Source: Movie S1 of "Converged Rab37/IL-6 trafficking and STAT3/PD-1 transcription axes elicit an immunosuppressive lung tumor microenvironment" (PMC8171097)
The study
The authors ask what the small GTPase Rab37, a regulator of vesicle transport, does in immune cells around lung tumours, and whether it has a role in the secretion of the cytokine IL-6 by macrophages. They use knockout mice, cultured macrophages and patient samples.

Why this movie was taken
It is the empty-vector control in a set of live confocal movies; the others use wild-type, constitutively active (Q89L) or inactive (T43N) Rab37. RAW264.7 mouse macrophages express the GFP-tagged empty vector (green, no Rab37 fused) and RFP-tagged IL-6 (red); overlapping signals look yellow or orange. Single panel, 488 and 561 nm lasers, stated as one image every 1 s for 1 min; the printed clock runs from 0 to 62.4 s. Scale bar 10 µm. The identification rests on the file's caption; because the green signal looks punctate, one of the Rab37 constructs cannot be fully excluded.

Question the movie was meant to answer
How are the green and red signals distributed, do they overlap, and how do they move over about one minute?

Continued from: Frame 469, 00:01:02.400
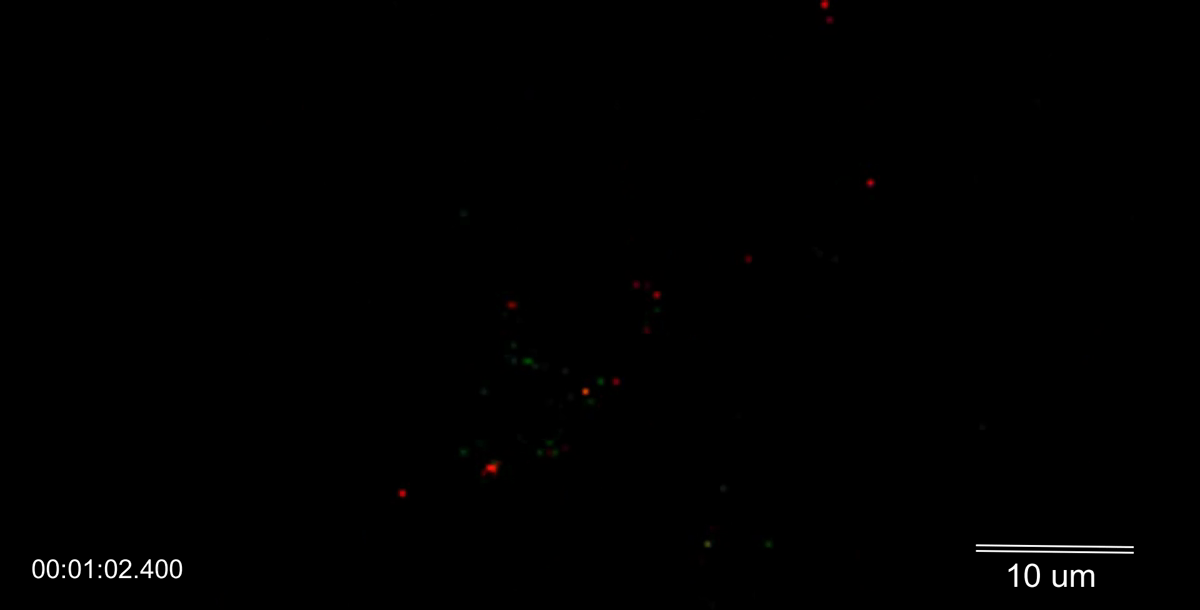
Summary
Macrophages package newly made IL-6 in the Golgi and send it through carriers and recycling endosomes to the plasma membrane [PMC4209870], with Rab GTPases guiding movement, tethering and fusion. Here IL-6 and GFP stayed in sparse puncta around a signal-free area, probably the nucleus, with an outer line of sites, from 0 to 62.4 s. Individual puncta came and went within these neighbourhoods: typically about 60% had a counterpart in the next image. Overlap was scarce at 0 s, rose by 8.4 s and came apart at 13.2 s before partly returning. Four sites held both labels for longer: a margin spot (1.2–12.0 s), a side spot (22.8–27.6 s), the far-margin site (50.4–60.0 s) and a central spot (54.0–62.4 s). IL-6 held the far margin from 31.2 s to the end. Tethered membranes with shifting neighbours fit best. Isolated puncta nearly always lasted exactly two images, so successive images probably share signal; their joint disappearances do not show refocusing or secretion. I saw no demonstrable secretion.

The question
The movie answers partly. IL-6 and GFP share perinuclear and outer-line neighbourhoods but are mostly separate puncta. About 20% of IL-6 puncta coincided with GFP within about 0.25 µm, against about 10% when the two labels were compared at different times, so overlap is modestly above chance. The same measure gave about 50% in the wild-type and active Q89L movies and 17% in the inactive T43N movie, which also exceed their own chance levels about twofold. This movie thus resembles T43N more than wild type or Q89L; with one movie of each, that is only suggestive. Apparent hops near 1–2 µm/s lack intermediate positions, and 1.2 s images that share signal cannot separate transport from replacement. I saw no convincing outward run. It gives a baseline without added Rab37 if it is empty vector, and cannot show what Rab37 does without quantified tracks.

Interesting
IL-6 returns to fixed places. The far-margin site held IL-6 at about 9.6–20.4 s, was almost empty at 30.0 s, and was occupied again from 31.2 s; the margin and side spots were also reused. These may mark anchored endosomes or docking sites; moderate confidence. Fast volumetric imaging without frame averaging, with Rab11, VAMP3 and microtubule markers, with and without nocodazole, would test it.

GFP is excluded from the presumed nucleus, although free GFP normally enters nuclei. The GFP signal is equally punctate, on a black background, in all four construct movies, so the pattern does not identify the construct; diffuse signal may have been cut off by processing. I am confident of the pattern, not its cause. Raw intensities, a nuclear stain, FRAP, untransfected cells and a GFP immunoblot would help.

The distant clump loses GFP before most of its IL-6, and both drop sharply at 30.0–32.4 s while the macrophage's IL-6 soon recovers. Acidic lysosomes quench GFP but spare RFP [PMC11864615], but bleaching, focus, movement out of the field or debris fit too; low confidence. LysoTracker, bafilomycin and single-label controls could separate these.

